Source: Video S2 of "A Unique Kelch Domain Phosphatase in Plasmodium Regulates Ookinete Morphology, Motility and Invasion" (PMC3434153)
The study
The authors work with the rodent malaria parasite Plasmodium berghei and ask what PPKL, a protein phosphatase with Kelch-like repeats, does during the life cycle. They delete the gene (ppkl–) and study the sexual and mosquito stages, including the ookinete, the stage that forms from the fertilised zygote and has to cross the mosquito midgut wall.

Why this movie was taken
It is the mutant half of a motility test; a companion movie shows wild-type ookinetes. Parasites cultured in vitro were collected 24 h after gametocyte activation, mixed 1:1 with medium and Matrigel, sealed under a coverslip and kept 1-2 h at 21°C before imaging. The methods state one image every 20 s for 20 min, which fits the 61 frames. Single greyscale panel that looks like transmitted light, with no fluorescent marker evident; no clock, scale bar or labels. The caption refers to one mature ppkl– ookinete but does not mark it, and the other objects in the field are not identified.

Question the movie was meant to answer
Does a ppkl– ookinete move in Matrigel over this period, and if so, how?

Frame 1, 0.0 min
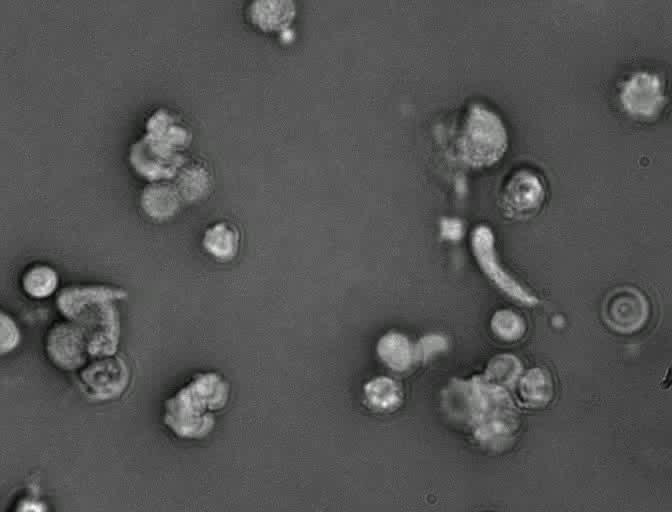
The likely subject is the free, gently curved, elongated cell, which has the banana form of a mature ookinete. This ppkl– parasite has therefore completed much of the change from round zygote to elongated, polarised cell, with one end broader and the other tapering. Transmitted light alone doesn't show which end is apical. The round cells and clumps around it are probably red blood cells, unfertilised or unconverted parasites and perhaps leukocytes from the culture. A bent cell in the cluster across the field might be another elongated parasite, but it is entangled.

In wild-type ookinetes, known from other work, the apical end secretes adhesins such as CTRP. Myosin A, anchored in the inner membrane complex beneath the plasma membrane, pulls on short actin filaments coupled to those adhesins and drives the cell forward, at several micrometres per minute in Matrigel. Subpellicular microtubules hold its shape, while cGMP and calcium signalling through kinases switch the motor on. The same gliding carries it through the midgut wall.

Removing a phosphatase could disturb that signalling, or the polarity and apical structures gliding needs. The gel gives this cell something to grip, and nothing visibly encloses it, but one frame can't show whether it moves. Displacement relative to the neighbouring round cells will be the test.

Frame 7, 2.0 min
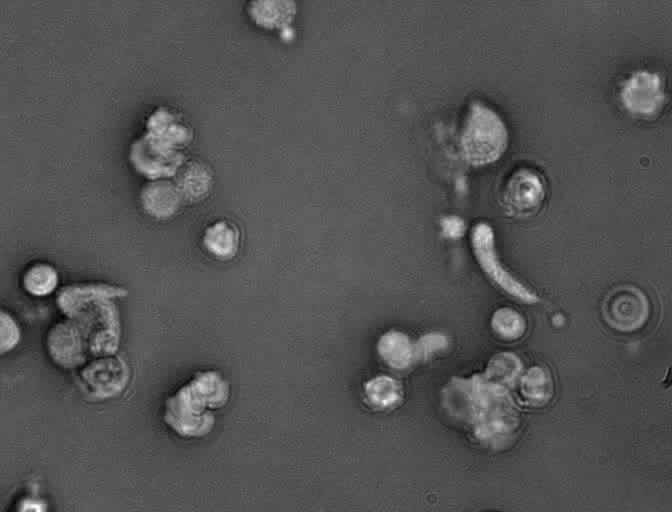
The ppkl– ookinete isn't gliding over these two minutes. Its ends stay within about 1% of a body length of their starting places among the neighbouring round cells, and most of the shift in view is shared by the whole field, so it is drift of the sample or stage. Distance alone is a weak test this early, because the wild-type ookinetes in the companion movie also gain only about a twentieth to a fifth of a body length of net distance in two minutes. Those cells bend, turn and roll, however, and this one doesn't. Its curve holds with no flexing, turning or clear rotation, so there is no sign of the motor pulling without net travel.

The smooth, unbroken outline argues against lysis, and its subpellicular skeleton probably still holds the shape, though neither proves the cell is alive. Motor activation, adhesin secretion or the apical machinery could be failing, but wild-type ookinetes also pause. A faint strand seems to join the tapering end to a small round body, so tethering is possible too. The bent cell in the cluster is equally still.

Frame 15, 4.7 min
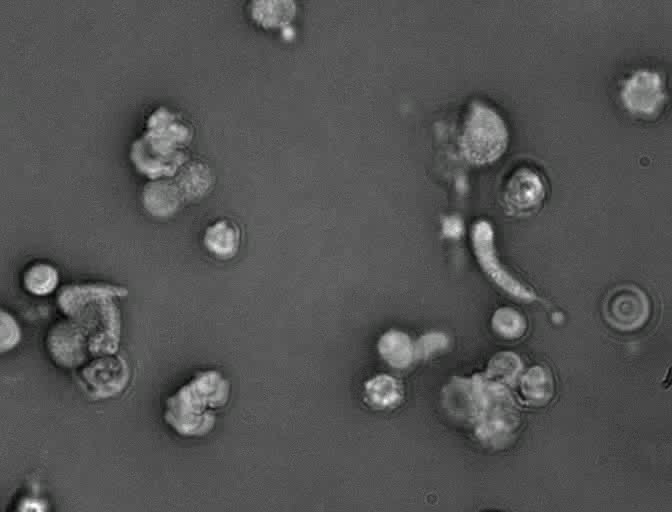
The ppkl– ookinete still isn't gliding, but it has slipped a little along its own axis, toward its broad end. The slip is about 2% of its length in this interval and 3% since the start. It isn't field drift, because the round cell beside it and the other neighbours keep their places. Both ends move together, and the small round body on the strand moves the same way, a little less far. The curve holds, with no bending or turning.

The strand is clearer now, and because its small body travels with the cell, the two are probably joined. That body is therefore not a fixed anchor holding the parasite back, which weakens tethering as the reason for the stall. The strand could be membrane left from incomplete separation, or shed material.

A slip of about 0.3 µm in a 10-12 µm cell is far below the 6-10 µm per minute of wild-type gliding in Matrigel (PMC4286792). A feeble motor pull or passive slip in a soft pocket of gel could produce it, so failure to switch on or organise the motor still fits better than normal gliding.

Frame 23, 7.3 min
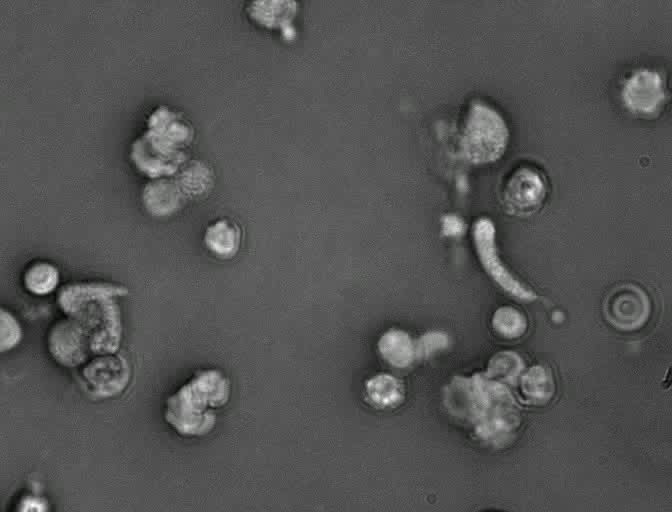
The ppkl– ookinete still shows no productive gliding after more than seven minutes. Its slip toward the broad end has almost stopped. The broad end gains only about another 1% of the cell's length, while the tapering tip and the small body on the strand hold their new places. The total since the start is about 3.5%. If the cell is about 10-12 µm long, typical of ookinetes, that is roughly 0.4 µm in seven minutes, about a hundredth of wild-type speed in Matrigel. Slow settling in a pocket of gel would explain it as well as weak motor force would.

The curve is kept and the cell doesn't visibly roll or flex, so there are no repeated failed strokes to suggest a running motor that merely lacks grip. The strand isn't visibly stretched either. The stall still fits a motor that isn't productively engaged, probably from faulty activation or apical organisation, but a dead or dormant cell could look the same. Cooling is a poor explanation, because 21°C suits P. berghei mosquito stages.

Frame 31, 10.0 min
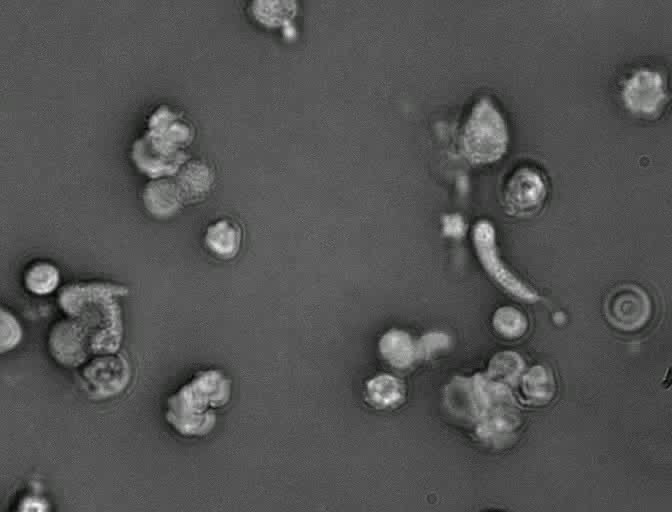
The ppkl– ookinete is now slipping back toward its tapering end, undoing about half of its earlier shift, and it still isn't gliding halfway through the recording. The broad end retreats by about 2% of the cell's length, and the tapering tip and the small body on the strand go with it, while the neighbouring round cell stays put. Cell, strand and small body therefore behave as one unit. A reversal along the same line doesn't look like gliding, which carries an ookinete onward with its front leading. Elastic recoil or settling of the gel explains it better, though relaxation after a brief, weak motor pull can't be excluded. The cell keeps its curve.

The large granular cell near the broad end changes too. Its tip, steady until now, rises by several per cent of the cell's height from about eight minutes, so its flat-sided dome becomes a pointed teardrop while the body stays as wide. It is probably a leukocyte reshaping its actin cortex, though slow turning in the gel could look similar. If the change is active, at least one cell here is alive and conditions aren't generally lethal, but that doesn't show that this ookinete is alive or which step of motility fails.

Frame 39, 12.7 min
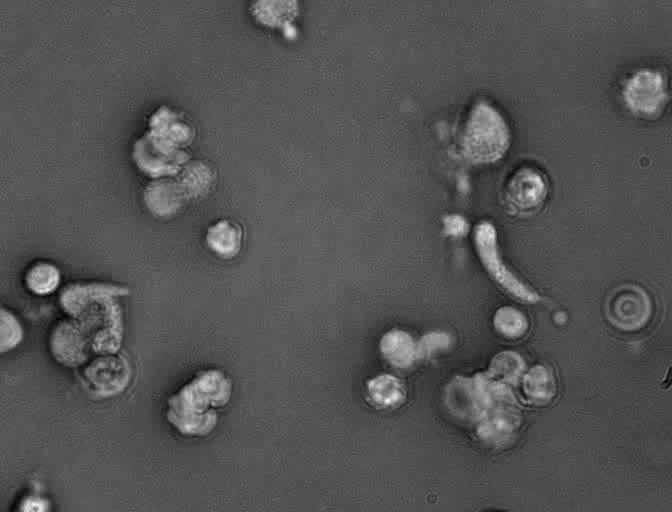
The ppkl– ookinete remains stalled through nearly thirteen minutes. Its return toward the tapering end has almost paused, adding less than about 1% of its length, so it still lies a little short of its starting place. The small shifts have not grown into a slow glide. The curve and the strand at the tapering end are unchanged, so there are no visible bending strokes and no pull on a tether. The granules inside it keep nearly the same pattern, so it isn't rolling about its long axis.

The stall has now lasted long enough to make an ordinary pause unlikely, and it still fits a gliding motor that was never productively engaged, probably through faulty signalling or apical organisation. The large granular cell has drawn back more than half of the tip it had raised. Its pointed form was therefore partly temporary, a rise and retreat lasting a few minutes, which fits a protrusion of a living cell's cortex but also a slow rocking in the gel. The viability of this ookinete remains untested.

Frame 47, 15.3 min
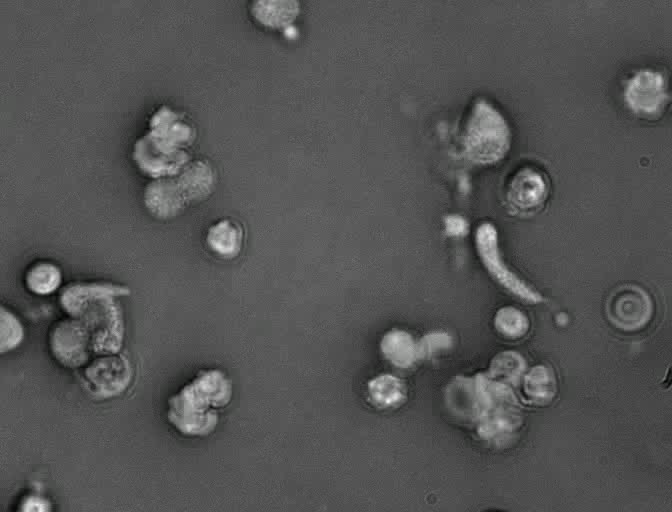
The ppkl– ookinete completes its slow slip back and lies where it started, so it has made no net progress in more than fifteen minutes. Its tapering tip moves about 1-2% of the cell's length, and the broad end follows by the same distance. The small round body on the strand moves too, so the tip doesn't close on it. The neighbouring round cell doesn't share this shift. The whole parasite, with its strand, has therefore gone out toward the broad end and returned along its own axis. An elastic return to a resting position in the gel explains this better than propulsion, which would have left it displaced. Whether a weak motor pull began the excursion can't be told. The cell makes no clear bend or turn.

The longer stall makes intermittent gliding less likely and still fits a motor that is not productively engaged, though it can't separate failed signalling from faulty apical structure or a non-viable cell. The large granular cell stays roughly teardrop-shaped with only minor outline changes, so it gives no fresh evidence of active movement.

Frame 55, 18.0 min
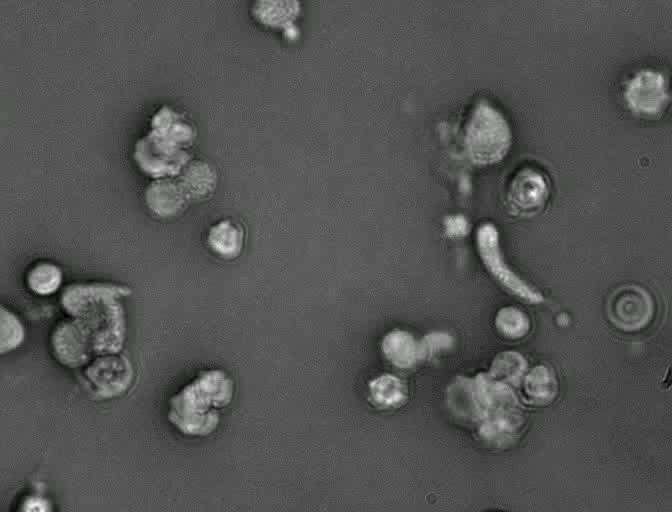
The ppkl– ookinete remains stalled at eighteen minutes, holding the place it returned to, apart from a slight shift that its neighbours share. Its tapering tip keeps its distance from the small body on the strand. The banana shape also holds without bending or turning, probably kept by the subpellicular skeleton while the gliding motor stays unengaged or uncoordinated. In the companion movie, three wild-type ookinetes had moved a net distance of about 0.7 to 2 body lengths by this time, coiling and turning as they went, so the contrast lies in both distance and shape. The bent, possibly elongated parasite in the cluster hasn't pulled free either.

The most visible activity is in a pair of touching granular round cells, one of them especially, whose internal texture is rearranged from one image to the next, as it has been throughout. Neighbours stay sharp and steady, so this is granules jostling inside the cells and not focus. Brownian motion would do this in living or dying cells, so it says little about culture health or whether this ookinete is alive. The ookinete's own granules stay nearly fixed by comparison.

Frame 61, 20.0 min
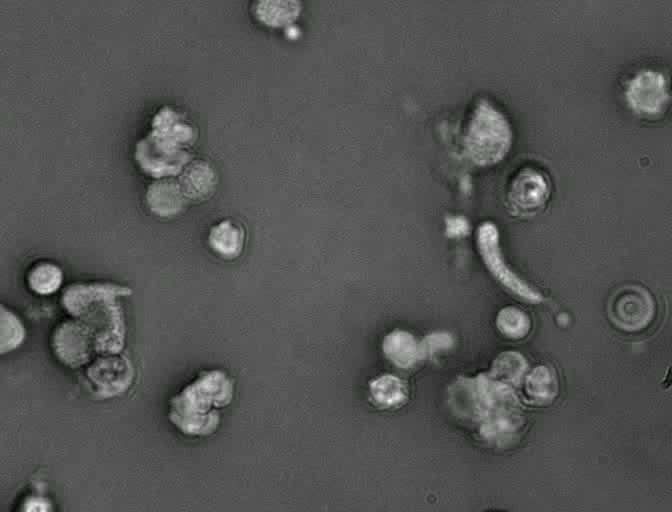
The ppkl– ookinete ends the 20 minutes without gliding. Over this interval its broad end, tapering tip and strand keep their places among the neighbouring cells to within about 1% of its length. It also holds its banana curve without flexing or turning. It finishes where it began, because its one slow slip toward the broad end, never more than about 3.5% of its length, was fully reversed. The movie's answer is therefore no productive motility, in a cell that has nevertheless acquired the elongated ookinete form.

In this cell, much of the shaping was achieved without PPKL while gliding is absent. The motor is probably not switched on or not organised at the apical end, but this movie can't separate those from death, or from a cell that stopped before imaging began. If the defect is general, such parasites would be expected to fail at crossing the midgut wall.

The bent cell in the cluster stays put too. The granular cells around it and in the cluster nearby only flicker in texture, with no lasting change.

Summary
Wild-type ookinetes, known from other work, glide when myosin A beneath the plasma membrane pulls on actin filaments coupled to adhesins secreted at the apical end. Calcium and cGMP signalling switch this motor on. This ppkl– parasite already had the elongated, curved, tapering form at 0 min, so much of its shaping from the zygote had succeeded, and its subpellicular skeleton probably holds that shape. It then made no net progress in 20 min. It did slip along its own axis toward its broad end, by about 3.5% of its length by 7.3 min, while its neighbours stayed put. The strand and small round body at its tapering end moved with it. About half of this was undone by 10 min and all of it by 15.3 min. At roughly a hundredth of wild-type speed and fully reversed, it looks more like elastic slip in the gel than gliding, though a brief weak motor pull is possible. The cell did not clearly bend or turn. A neighbouring granular cell raised a pointed tip between 7.3 and 10 min and partly withdrew it by 12.7 min. The motor is probably not activated or not organised, but a dead cell would look similar.

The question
This ppkl– ookinete does not glide in Matrigel over the 20 minutes. The movie answers that clearly for this one cell, assuming the free, banana-shaped parasite is the one the caption means. The 0.0, 7.3, 15.3 and 20.0 min frames show it best, because they catch the start, the farthest point of the small slip, the return and the end. In the companion movie, three wild-type ookinetes moved a net 0.7 to 2 body lengths by 18 min, while bending, coiling and turning. This cell's curve never swings out of view, so sustained rolling about its long axis is unlikely, although brief movements between the 20 s images could be missed. The movie only partly addresses PPKL's role: it doesn't test viability, and cannot say which step of motility fails.

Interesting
1. A thin strand links the tapering end to a small round body, clearest from 4.7 min. The body moves out and back with the cell, so I am fairly sure they are joined, and it is not a fixed anchor that stops the parasite. It could be a membrane tether, shed material or a remnant of incomplete separation from the zygote. In at least one companion wild-type cell the thicker end leads, so the strand is probably at the rear, but no marker shows this. Membrane dye, an apical marker and electron microscopy in both genotypes would test this.

2. A bent, possibly elongated cell in a cluster also stays still throughout. It may be a second immotile ppkl– ookinete, two elongated cells crossing, or one trapped by its neighbours. Its identity is uncertain. An ookinete surface marker such as P28, a viability dye and tracking of many free cells would resolve it.

3. The large granular cell raises a tip at about 8-10 min and then draws part of it back. It may be a living leukocyte, which would argue against generally lethal conditions, but turning in the gel is possible. Confidence is low to moderate. A CD45 label, z-stacks and an actin inhibitor would test it.

